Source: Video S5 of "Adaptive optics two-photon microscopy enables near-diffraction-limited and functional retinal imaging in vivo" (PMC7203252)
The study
The authors built a two-photon microscope with adaptive optics, which measures and corrects the optical aberrations of the eye, and used it to image the retina of living, anaesthetised mice through the pupil. One part looks at immune cells in the retina after an excitotoxic injury.

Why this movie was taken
It belongs to the NMDA injury experiment. Cx3Cr1-GFP transgenic mice received an injection of NMDA into the eye, an acute model of retinal damage. The matching figure panel was taken eight hours after NMDA; the movie is presumably from the same time. Green is GFP in Cx3Cr1-expressing cells, which include resident microglia and some blood leukocytes. Red is Evans blue, injected intraperitoneally to show blood vessels; the broad red diagonal band is a retinal blood vessel. Single panel, aberrations corrected. The printed clock runs from 0 to 344 s over 87 frames, about 4 s apart. No scale bar is visible in the frames seen.

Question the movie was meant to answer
How do the GFP-positive cells in and around a retinal blood vessel behave over several minutes after NMDA treatment?

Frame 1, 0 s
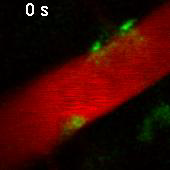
The retina is being watched where its blood supply meets its immune cells. Evans blue binds plasma albumin, so it fills the vessel lumen, while endothelium sealed by tight junctions normally keeps this plasma out of the neural tissue. Fine streaks across the lumen are probably red cells, which exclude the dye, sweeping past during the scan, so blood is likely flowing. Cx3Cr1-GFP marks resident microglia, perivascular macrophages and circulating monocytes, so position and behaviour must help tell them apart.

NMDA overdrives glutamate receptors on ganglion and amacrine cells, and the resulting calcium overload kills many of them. In other work, this injury activates microglia and recruits leukocytes, which roll, adhere, crawl along endothelium and sometimes cross it. The movie tests which of these behaviours occur here.

At the start, two compact, bright cell bodies hug the outside of one wall, with weaker GFP spreading over the adjoining lumen; they are probably perivascular macrophages or microglia. At the opposite wall, a rounded cell with a dim extension overlaps the plasma, as expected of a monocyte adhering inside the vessel, although a cell above or below the lumen could look similar. A dimmer cell lies in the parenchyma, probably a microglial cell. The plasma edge shows no obvious leak, but one frame cannot establish movement.

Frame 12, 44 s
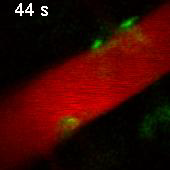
GFP-positive cells at the vessel are now crawling, and a leukocyte has probably rolled in and stuck. The rounded cell overlapping the plasma shifts its bright body along the wall by a little over half its length in 44 s, broadening and then regathering. This pace suits a monocyte gripping the endothelium through integrins while actin remodels its shape, although a cell above or below the lumen remains possible. A much quicker, faint GFP-positive body appears by the same wall at 4 s, lies about two cell lengths nearer the rounded cell at 8 s, and from 12 s is replaced by a dim smear just behind that cell. The smear persists, so this is probably selectin-mediated rolling that ended in arrest and flattening, if it is all one cell.

Part of the weak GFP beside the opposite wall also moves: a dim patch stretches away from the nearer wall-hugging cell and, by 36–44 s, lies over the lumen, largely separate. This revises my earlier reading of that signal as simply spread from the bright cells; it is probably another crawling leukocyte, or possibly an extending process. The two compact cells and the parenchymal cell hold their places, consistent with resident macrophages or microglia.

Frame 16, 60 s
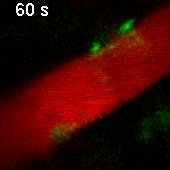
The rounded cell overlapping the plasma now takes a clear crawling step along its wall, faster than before. At 44 s its bright body sat behind a dim extension. By 52 s its GFP has spread into that extension, and by 60 s most of it lies further along the wall with a small tail trailing behind. Even after subtracting a slight drift shared by the whole field, the cell advances by roughly half to two-thirds of its width in 16 s. The extension was therefore probably a leading protrusion, with new adhesions gripping the endothelium ahead while actomyosin contraction draws up the rear. Its GFP also dims, perhaps because it flattens or tilts out of focus.

A second behaviour appears on the same wall: a body with little GFP dents the plasma far behind the rounded cell at 56 s, and at 60 s a similar, weaker dent lies more than a cell length closer. If this is one cell, it is probably a leukocyte with little or no Cx3Cr1-GFP rolling along the endothelium, and its direction suggests that of blood flow.

The faint patch over the lumen persists, barely moving beyond the drift; a cell free in the blood would be swept away, so it is probably attached to the near or far wall. The smear behind the rounded cell and the two compact cells stay in place.

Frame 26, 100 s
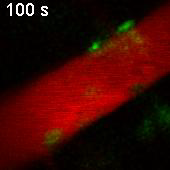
Leukocytes roll and crawl along the same endothelium at clearly different speeds. The low-GFP body seen at 56–60 s is probably the one that indents the plasma nearer the rounded cell at 64 s and lies close behind it at 68 s, advancing more than a cell length every 4 s. That is far below plasma speed, as expected of selectin-supported rolling, and its course suggests that blood flows toward the rounded cell. The rounded cell meanwhile draws in its short tail between 60 and 92 s, becoming a compact oval about 60% of its length further along. This rear release completes its earlier step.

The faint cell over the lumen edges forward until about 80 s, then speeds up. By 100 s it has travelled roughly its own width, far beyond the drift, mainly along the vessel in the same direction. It has gathered into a rounder patch well away from the compact cells, so an extending process is now less likely than a monocyte crawling on the near or far endothelium.

At 100 s another dim, GFP-positive body that partly excludes plasma dye appears upstream at the wall. It was absent at 92 s, so it probably arrived with the blood; whether it rolls or adheres is still open. The compact cells stay put.

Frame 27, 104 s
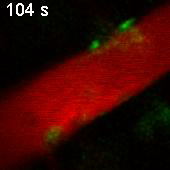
The body that appeared at the wall at 100 s is probably rolling. Its first position is clear of GFP by 104 s, but a faint GFP-positive smear now lies about one cell length further along the same wall, toward the rounded cell. One cell length in 4 s is far slower than plasma and far faster than the crawling cells, and the direction matches that of the earlier low-GFP body. Selectin bonds that form at the front and break at the rear would give such motion, whereas firm integrin-mediated arrest would have held the cell in place. The link rests on two frames 4 s apart, so a different cell cannot be excluded.

The faint cell over the mid-lumen dims by about half but keeps its position, so it probably stays attached while tilting or moving slightly out of focus. The rounded cell stays attached, shifting little, and the dim smear close behind it, present since 12 s, persists. The two compact cells remain at their wall.

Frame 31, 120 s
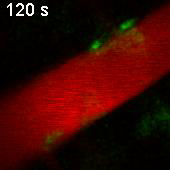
A leukocyte rolls along the endothelium here and probably joins the flattened cell already held behind the rounded cell. The faint GFP signal seen at the wall at 104 s becomes a distinct, partly dye-excluding body at 108 s, then lies roughly two-thirds of a cell length further along at 112 s, where it meets the older smear. A few micrometres per second is far below plasma speed but faster than the crawling cells, as expected when selectin bonds form and break under shear. By 116 s it is no longer a separate body, but this stretch of wall keeps a GFP signal about one and a half times its level before the cell came. It therefore probably arrested and flattened here, although part of the gain could come from the mid-lumen cell drawing near.

The mid-lumen patch edges about half its width toward this wall, so it is still attached. The rounded cell narrows and lengthens along the wall, dimming as it does so, probably repolarising for another crawling step. The compact cells stay put.

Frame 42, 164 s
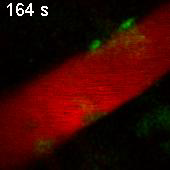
A leukocyte at the wall upstream of the rounded cell is now probably firmly adherent. The GFP smear there persists and brightens throughout these 44 s and partly excludes plasma dye, forming a wedge against the endothelium. Blood flow would remove an unattached cell, so integrins probably hold it. It may combine the cell that rolled in at 108–112 s with the dim one that has occupied this stretch since 12 s; they cannot be separated here.

The mid-lumen cell gathers and creeps toward this wedge until the two nearly touch; shared adhesive endothelium or chemokine could explain this, but they may lie at different depths. The rounded cell shortens into a compact oval by 144 s, about half a cell length further on, then broadens and dims as it edges ahead, so crawling continues.

A dye-excluding body with little GFP appears at the wall at 148 s alone. Another, over the lumen, moves downstream by a little over half a cell length between 156 and 160 s and again by 164 s. It is too slow to be free in the blood, so it is probably a leukocyte with little or no Cx3Cr1-GFP rolling on the near or far wall. The compact cells stay put.

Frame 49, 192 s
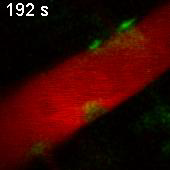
Two leukocytes have probably come together on the endothelium upstream of the rounded cell. Between 164 and 176 s the mid-lumen cell draws in the faint extension trailing toward the vessel centre as its GFP closes onto the adherent wedge. By 192 s they form one brighter, dye-excluding mound that protrudes further into the plasma. This cell now moves across the vessel rather than along the inferred flow, which favours active crawling over passive drag. Both may be drawn to the same patch of activated, ICAM-1-rich endothelium, or the adherent cell may help hold the newcomer; overlap at different depths could look the same. Neither cell visibly leaves the vessel.

The rounded cell creeps on by about a third of its width and dims, still attached. At 184 s alone, a small GFP-positive body appears in the lumen further downstream, probably a leukocyte passing in the blood. The compact cells hold their places, further supporting residency.

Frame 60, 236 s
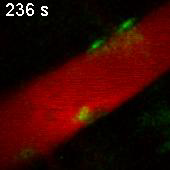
The leukocyte mound upstream of the rounded cell now repolarises and crawls in the inferred flow direction, so the encounter on this patch of endothelium did not end in a stable arrest. A dye-excluding body with little GFP first rolls down the same wall, at least a cell length per frame from 200 s, and lies against the mound's upstream side at 208 s, just as the mound's GFP briefly resolves into an inner lobe and a wall-side body. It is not distinct afterwards, so whether it stuck or passed is open. At 216 s a small protrusion appears on the mound's downstream side and persists, and by 236 s the GFP has condensed into a compact, brighter body about half a cell width further along. The lasting protrusion suggests actin-driven extension, new integrin adhesions and contraction of the rear; the brightening may reflect rounding up or movement into focus. A faint wedge remains behind at the wall, either this cell's trailing edge or a flattened second leukocyte, so my two-cell reading stays unproven.

The rounded cell advances by most of its width along the wall. The compact cells stay beside the opposite wall. The parenchymal cell has almost lost GFP from its lobe nearer the vessel, a decline under way since about 100 s; process retraction or a focal shift could explain it. No labelled cell visibly crosses into the retina.

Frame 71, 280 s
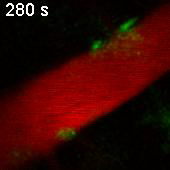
The leading leukocyte upstream of the rounded cell breaks away from the faint wedge, slips downstream and grips the endothelium again. It rounds up by 244 s, then travels more than its own diameter by 248 s. If it is about 10 µm wide, that is around 3 µm/s, as fast as the cells seen rolling at this wall and far faster than the crawling cells, so shear probably dragged it along during a brief loosening of its integrin bonds. From 248 s it hardly advances and, by 256 s, lies as a flattened oval against the wall, suggesting renewed adhesion and spreading. Its GFP, first concentrated downstream, evens out by 280 s, perhaps as the cell repolarises.

The wedge stays behind across a clear gap from 248 s, at the place where a dim cell has been held since 12 s. This strengthens the reading that a separate, flattened leukocyte sat beneath the mound, although a shed trailing fragment is possible. It fades to a faint trace by 272–280 s, having flattened, partly detached or left focus.

The original rounded cell is now dim but still creeps downstream, by about half its length between 236 and 280 s, so it remains attached. The compact cells remain in place.

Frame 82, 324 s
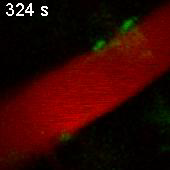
The leading leukocyte completes another crawling step, then holds its place on the endothelium. Its flattened oval looks briefly two-lobed at 288 s, and by 296 s its GFP has gathered into a compact body about a third of a cell width further downstream. The upstream edge moves more than the leading edge, as expected if actomyosin pulls in the rear while integrins anchor the front. It then advances little beyond the common drift, so its grip probably outlasts the earlier slide. Its GFP signal shrinks and dims by 324 s; rounding up, leaving focus or starting to cross the wall could each do this, but no labelled cell appears outside.

At 304 s a low-GFP body excludes plasma dye just upstream of it, and a fainter dent lies against it at 308 s before disappearing, probably a passing leukocyte that slowed at the same stretch of wall.

The original rounded cell persists as a faint patch that still creeps downstream, by about a quarter to a third of its length, so it remains attached. The two compact cells stay beside the opposite wall.

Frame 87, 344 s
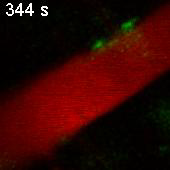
The leading leukocyte stays on its patch of endothelium while its GFP drains from view, so the slide-and-crawl sequence ends without a visible exit from the vessel. The signal weakens from 324 to 336 s and is barely detectable at 340 and 344 s, while its remnant shifts little beyond the common drift. A cell torn off by flow should vanish between two frames; this gradual fading instead suggests that it flattened or crept around the curved wall out of focus. Diapedesis out of the focal plane is possible, but no labelled cell emerges in the adjoining retina. The original rounded cell, very faint, seems to creep on until it reaches the downstream edge of the imaged field.

The two compact cells have kept their places beside the opposite wall for all 344 s, the strongest evidence here for resident perivascular macrophages or microglia. The plasma border shows no obvious leak. Together, these behaviours fit monocyte capture, rolling and crawling on activated endothelium, but without an untreated vessel the movie alone cannot attribute them to NMDA.

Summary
A retinal vessel carries leukocytes past endothelium that can capture them: selectins support brief rolling, integrins support arrest and crawling, and resident macrophages or microglia stay outside the wall. These molecular roles come from other work.

Here, a rounded GFP-positive cell, probably a monocyte, crawled along one wall, extending its front and then drawing in its rear (clear at 44–60 s). It advanced about four cell lengths by 304 s, dimming steadily, and seemed to reach the edge of view near the end. Other leukocytes probably rolled along the same wall at 4–8, 56–68, 100–112 and 200–208 s, two with GFP and two with little. The first left a flattened GFP smear at one site from 12 s; the third probably arrested there. A faint cell that crawled over the lumen's face from about 36 s merged with this wedge in projection by 192 s, then a compact cell emerged by 236 s. It slid more than its own diameter at 244–248 s, gripped again, and faded by 340 s. Two compact cells stayed beside the opposite wall throughout, probably resident. No labelled cell visibly entered the retina, and the plasma border showed no obvious leak.

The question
The movie answers this partly. GFP-positive cells behave in at least three ways: some crawl along the vessel wall for minutes (0, 100, 164, 236 and 280 s follow one such cell), some probably roll, covering about a cell length or more every 4 s (4–8 and 100–112 s), and two remain in place beside the opposite wall (0 and 344 s). One cell also slides and re-adheres at 244–248 s.

Crawling is the clearest result. Rolling is recurrent, but linking a cell between frames 4 s apart is an inference, and intraluminal position is inferred because a single plane does not resolve depth. The movie shows no diapedesis, and without an untreated vessel it cannot show that NMDA caused these behaviours.

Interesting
1. Leukocytes repeatedly engage one stretch of wall (12–244 s), and a dim adherent cell was probably there first, so either an adhesive patch of endothelium or recruitment by an already attached cell is possible. Confidence is low to moderate, since overlap in depth could mimic meeting. Fast z-stacks with ICAM-1/VCAM-1 labelling and blocking antibodies would test this.

2. Crawling and rolling cells move in the same direction along the vessel, so the crawlers probably go with the flow. If the rounded cell is 10 µm long, it averages roughly 9 µm/min to 280 s, like patrolling monocytes in kidney and mesenteric venules; those in venules often loop or meander, and a clear downstream bias is reported only in arteries [PMC5742122]. The shared direction is fairly secure, but its cause is not. Line scans would measure flow; LFA-1 or Mac-1 blockade would test integrin dependence.

3. The parenchymal GFP-positive cell gradually loses its lobe nearer the vessel from about 100 s, almost completely by 240 s, while its other lobe and the compact cells dim far less. This exceeds general fading, so microglial process retraction is possible, but a local focal shift is equally plausible and confidence is low. Volumetric imaging before and after NMDA, with a microglia-specific reporter such as Tmem119, would decide.

